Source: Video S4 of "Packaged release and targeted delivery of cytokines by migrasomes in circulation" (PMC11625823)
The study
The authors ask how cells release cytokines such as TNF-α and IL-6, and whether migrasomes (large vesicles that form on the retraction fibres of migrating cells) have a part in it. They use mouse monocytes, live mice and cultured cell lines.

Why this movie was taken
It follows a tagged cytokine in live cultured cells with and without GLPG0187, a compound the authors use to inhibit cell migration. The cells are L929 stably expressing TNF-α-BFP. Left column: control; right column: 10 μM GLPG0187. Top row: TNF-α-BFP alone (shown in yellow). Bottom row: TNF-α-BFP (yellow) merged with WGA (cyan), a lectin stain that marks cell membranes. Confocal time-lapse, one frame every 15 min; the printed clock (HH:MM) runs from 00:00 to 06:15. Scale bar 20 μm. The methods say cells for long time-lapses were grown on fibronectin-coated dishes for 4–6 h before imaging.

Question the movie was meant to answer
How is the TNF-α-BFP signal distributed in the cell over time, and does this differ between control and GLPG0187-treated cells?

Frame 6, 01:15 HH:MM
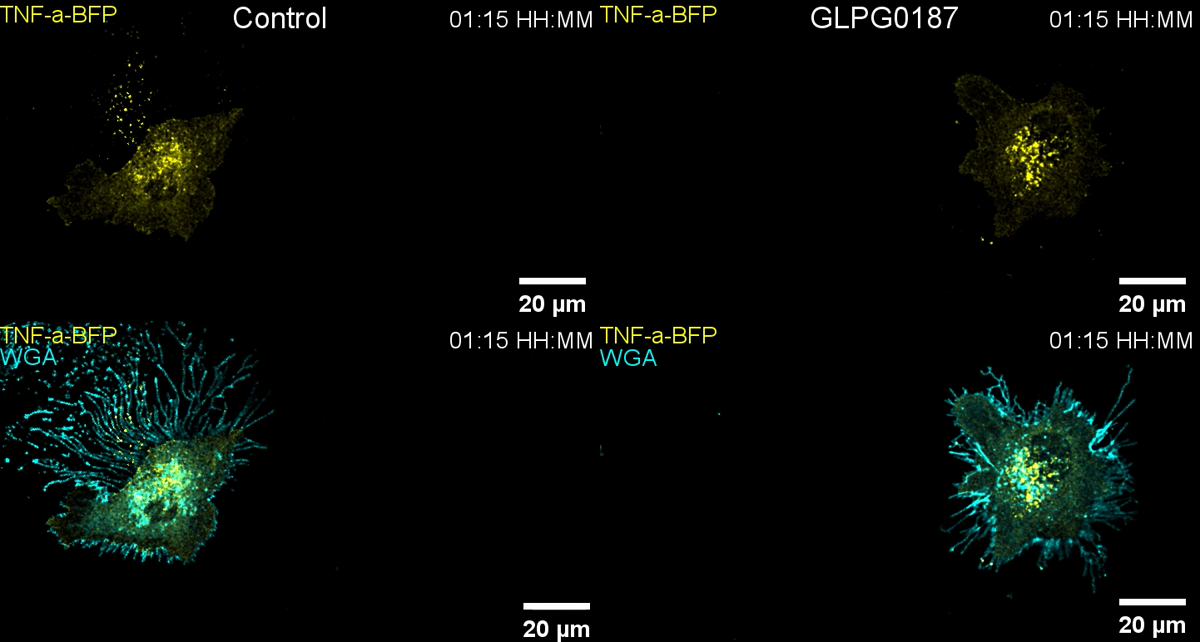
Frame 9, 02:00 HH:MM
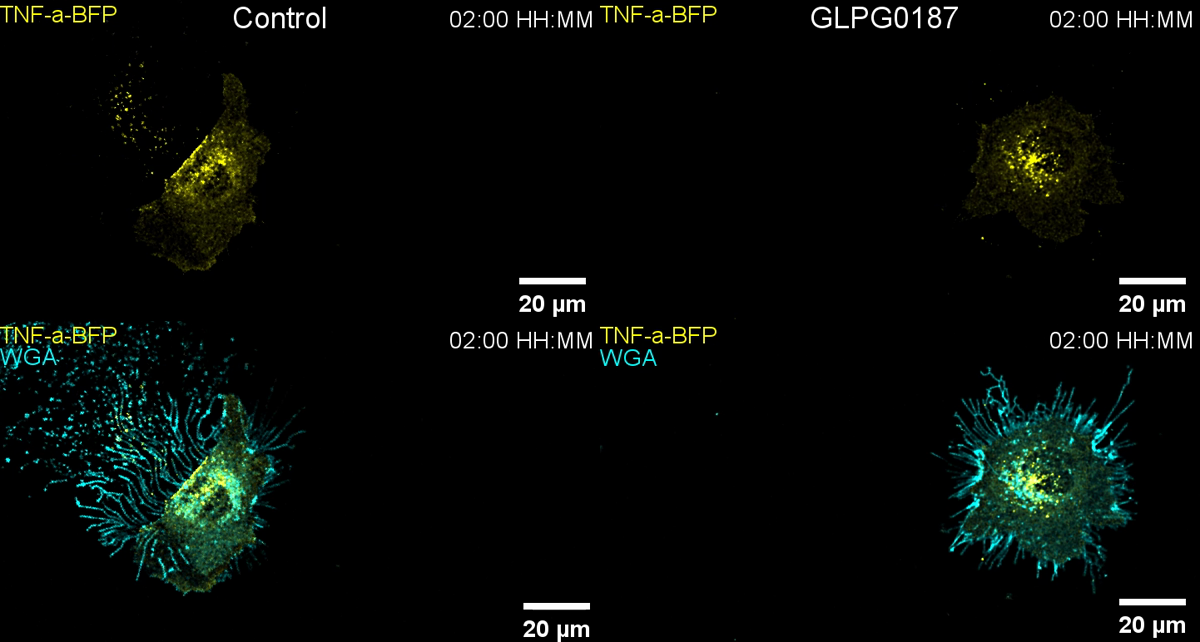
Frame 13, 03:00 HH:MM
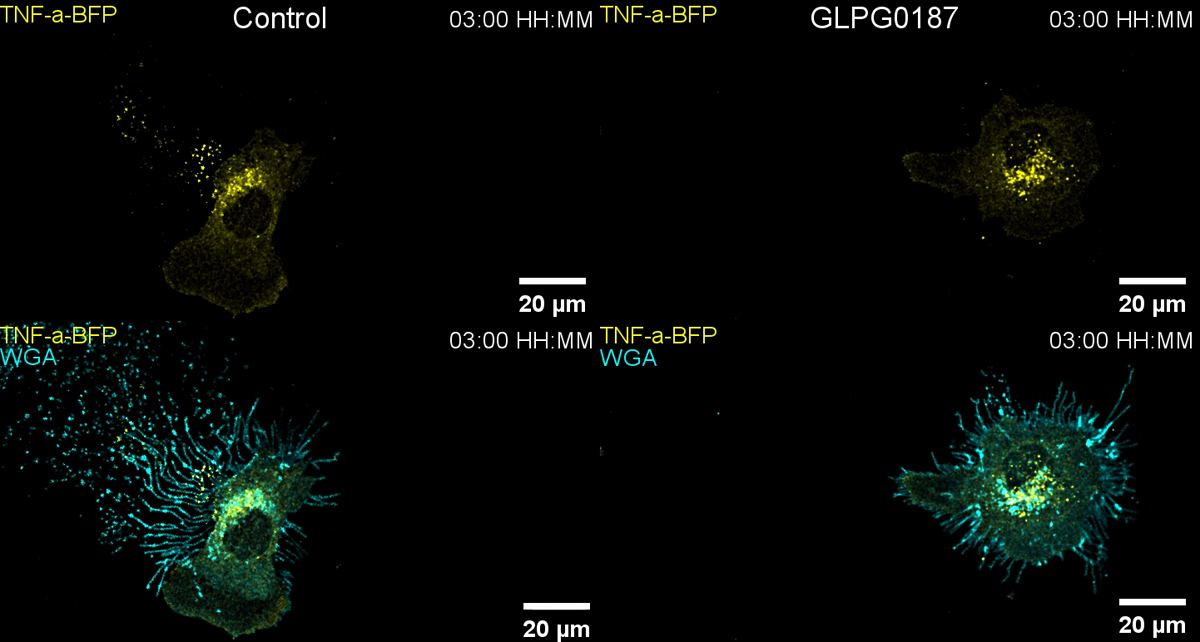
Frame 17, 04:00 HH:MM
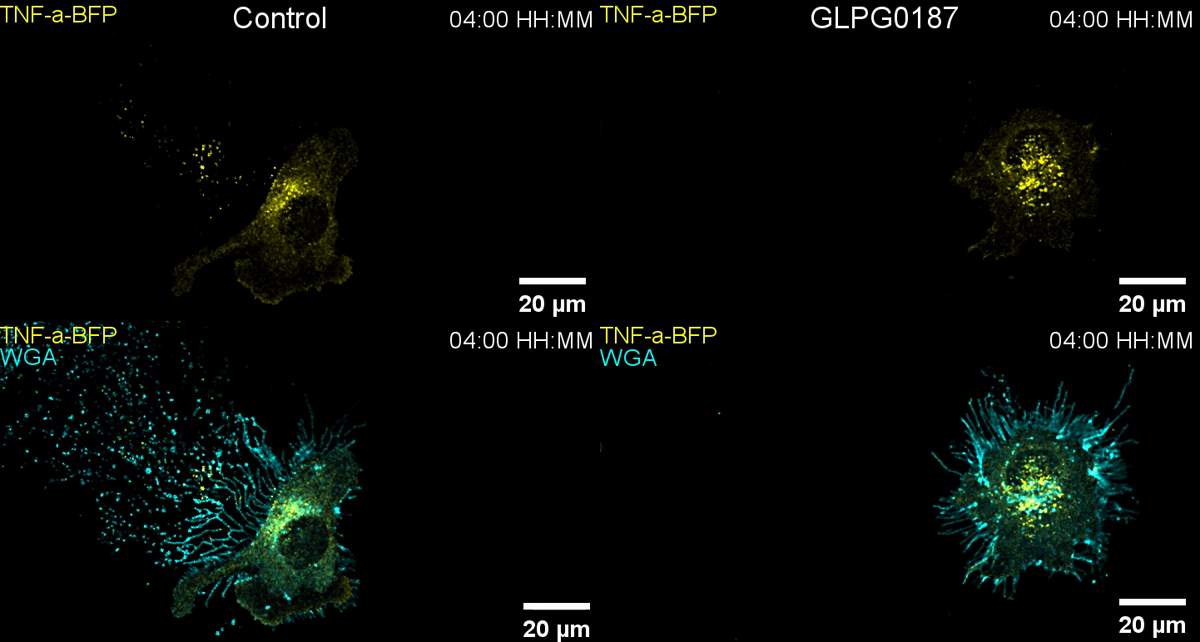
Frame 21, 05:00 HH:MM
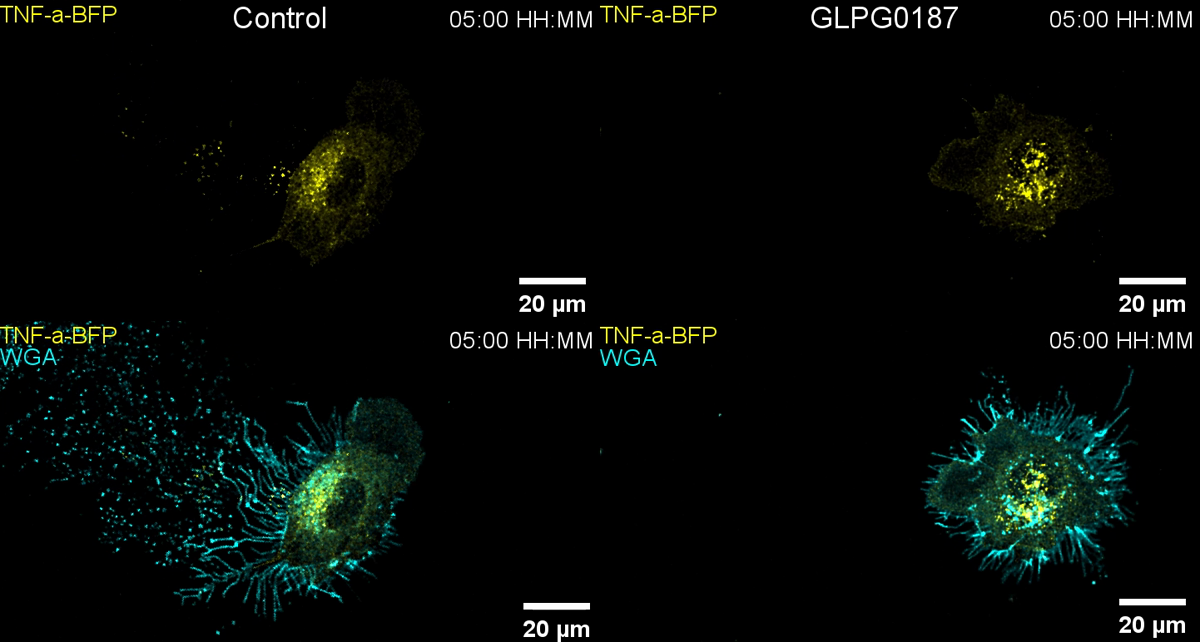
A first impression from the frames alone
Stationary neighbouring deposits lose TNF-α-BFP at different rates, while WGA largely persists. Deposited puncta hold position but fade. Many in the first trail fall below half their 01:15 brightness by about 02:30-03:00, while some change little, and two similar puncta about 4 µm apart in the second deposit diverge by 06:00. WGA-labelled spots remain more visible. Possible causes are shedding of transmembrane TNF-α, leakage or rupture of individual vesicles, acidification affecting BFP, or slight focus differences. Unequal loss argues against uniform bleaching alone and suggests two classes of deposit.

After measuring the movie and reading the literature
Shed TNF spots fade at unequal rates
In one crawling cell, spots of tagged TNF-α left behind fade within about one to three hours at unequal rates, but the membrane stain in the same spots also falls, so the movie does not show whether TNF-α was released or the whole spots decayed, bleached or left focus.

What is missing comes first: nothing here isolates release from loss of the whole spot. There are no z-stacks, raw intensities, non-released tag or TACE inhibitor, and the one available test, whether WGA stays while TNF goes, came out largely against selective loss during the first 1.5 h.

Seen: one control L929 cell leaves clusters of TNF-α-BFP spots that hold position (shifts at most 0.7 px) and dim in the order they were laid down. Of 40 tracked spots, 38 fell to half, with half-times of 0.5-2.75 h. The spread at 1.5 h (log SD 1.13 and 0.77) exceeds one common rate with measured noise and an assumed display cut (at most 0.69 and 0.22); a cruder noise model leaves a thinner margin. Six of 12 close, similar pairs diverged more than two-fold.

The first reader's other two claims fail. WGA in the same spots fell to 0.36-0.44 at 1.5 h, like TNF; TNF is clearly lower only by 2.5 h. In the clearest pair WGA diverges too, and in the first deposit the two labels change together between frames (r=0.49; 0.16 in the second). Two classes are not shown.

Cause, untested: I favour staggered, calcium-dependent emptying on top of fibre and migrasome decay (45%). The paper supports the process in bulk: BAPTA blocks TNF loss from purified migrasomes and a TACE inhibitor acts partly, and Fig. S3a shows the control trail emptying. In Video S6, one cell each, control spots keep 6-7% and BAPTA spots 84-86% at 1.5 h from frame 7. Against this, from frame 1 the figures are 51-56% and 90%, the control panel shows a focus-like dip and recovery, BAPTA spots fade later and vary as widely. In IL-6 Video S7 the control at one stage kept more than BAPTA (0.97 vs 0.69), and its trail later dropped in one frame. Video S5 IL-6 trails held about 90% for 1.9 h. Whole-spot decay or focus (30%) and bleaching (18%) stay open.

The nearest known result is the source paper itself; a review gives migrasome lifespans of 200-400 min ending in rupture, and the sister paper finds fewer vesicles in distal migrasomes. Only the spot-to-spot spread in one cell is unreported in what I read, and it is what unsynchronised release or ordinary migrasome decay would give. Low interest.

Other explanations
(1) Whole-spot decay, rupture, or movement out of focus taking both labels (30% as main cause). For: WGA falls to 0.2-0.3 by 2.5 h in the same spots; clearest pair diverges in WGA too; losses correlate in deposit 1 (rho 0.56, p=0.007), and step changes are coupled (r=0.49); sister movies show focus-like jumps. Against: TNF ends lower than WGA in about 80%, though the display floor could exaggerate this; deposit 2 correlation is not significant (rho 0.31, p=0.21) and coupling weak; no single interval shows a common large drop in deposit 1 (median TNF steps -0.06 to -0.20; deposit 2 to -0.47).

(2) Photobleaching (18%). For: deposits are not replenished, so bleaching also gives age-ordered fading; median steps are fairly even in deposit 1; TNF-free WGA spots fall to 0.54 and 0.43 at 1.5 h. Against: spread beyond uniform-rate nulls; GFP trails in S5 and S6 BAPTA persist better, but with another fluorophore and possibly other settings.

(3) Display clipping or saturation as whole cause (5%). 2 of 15 and 4 of 17 spots start saturated and background is cut to zero; spread exceeds the clipping nulls, raw data needed.

(4) Acidification quenching BFP (2%): untested.

(5) Two intrinsic classes: not supported. The long-lived spot of deposit 2 lies beside a WGA fibre that stays bright (1 spot, by eye).

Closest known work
Nearest: PMC11625823 (source, opened): calcium-dependent loss of TNF from detached migrasomes in bulk and in one imaged migrasome. Left as new: only the per-spot spread in one cell, cause untested.
PMC11291916 (opened, passages): distal migrasomes hold fewer intraluminal vesicles, BAPTA retains them, SNARE fusion; I found no per-spot TNF decay in those passages.
PMC9023195 (review, opened, passages): average migrasome lifespan 200-400 min in NRK cells, then rupture or disappearance with release; same kind of staggered loss, not TNF.
PMC7939438 (opened, passages): live reporter of TNF shedding in whole cells, not deposits.
PMC9786993 (abstract only): release by rupture or leaking.

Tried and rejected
Two-class split (BIC conflicting). Lateral stage drift (at most 0.7 px). Initial brightness or position as predictor (all p>0.1). Initial WGA predicting TNF retention: only deposit 2 (rho 0.50, p=0.026), many tests, not claimed. Stepwise loss: largest one-interval drop has median 0.43 and 0.35 of the start, above 0.6 in 5/22 and 0/18, so mostly gradual. My earlier use of Video S6 as a clean bleaching control is withdrawn: its control panel has a focus-like dip and BAPTA spots are as variable. The first noise model was inflated by outlying spots, so spots were re-selected as present in the next frame. Scripts in checks failed on array sizes.

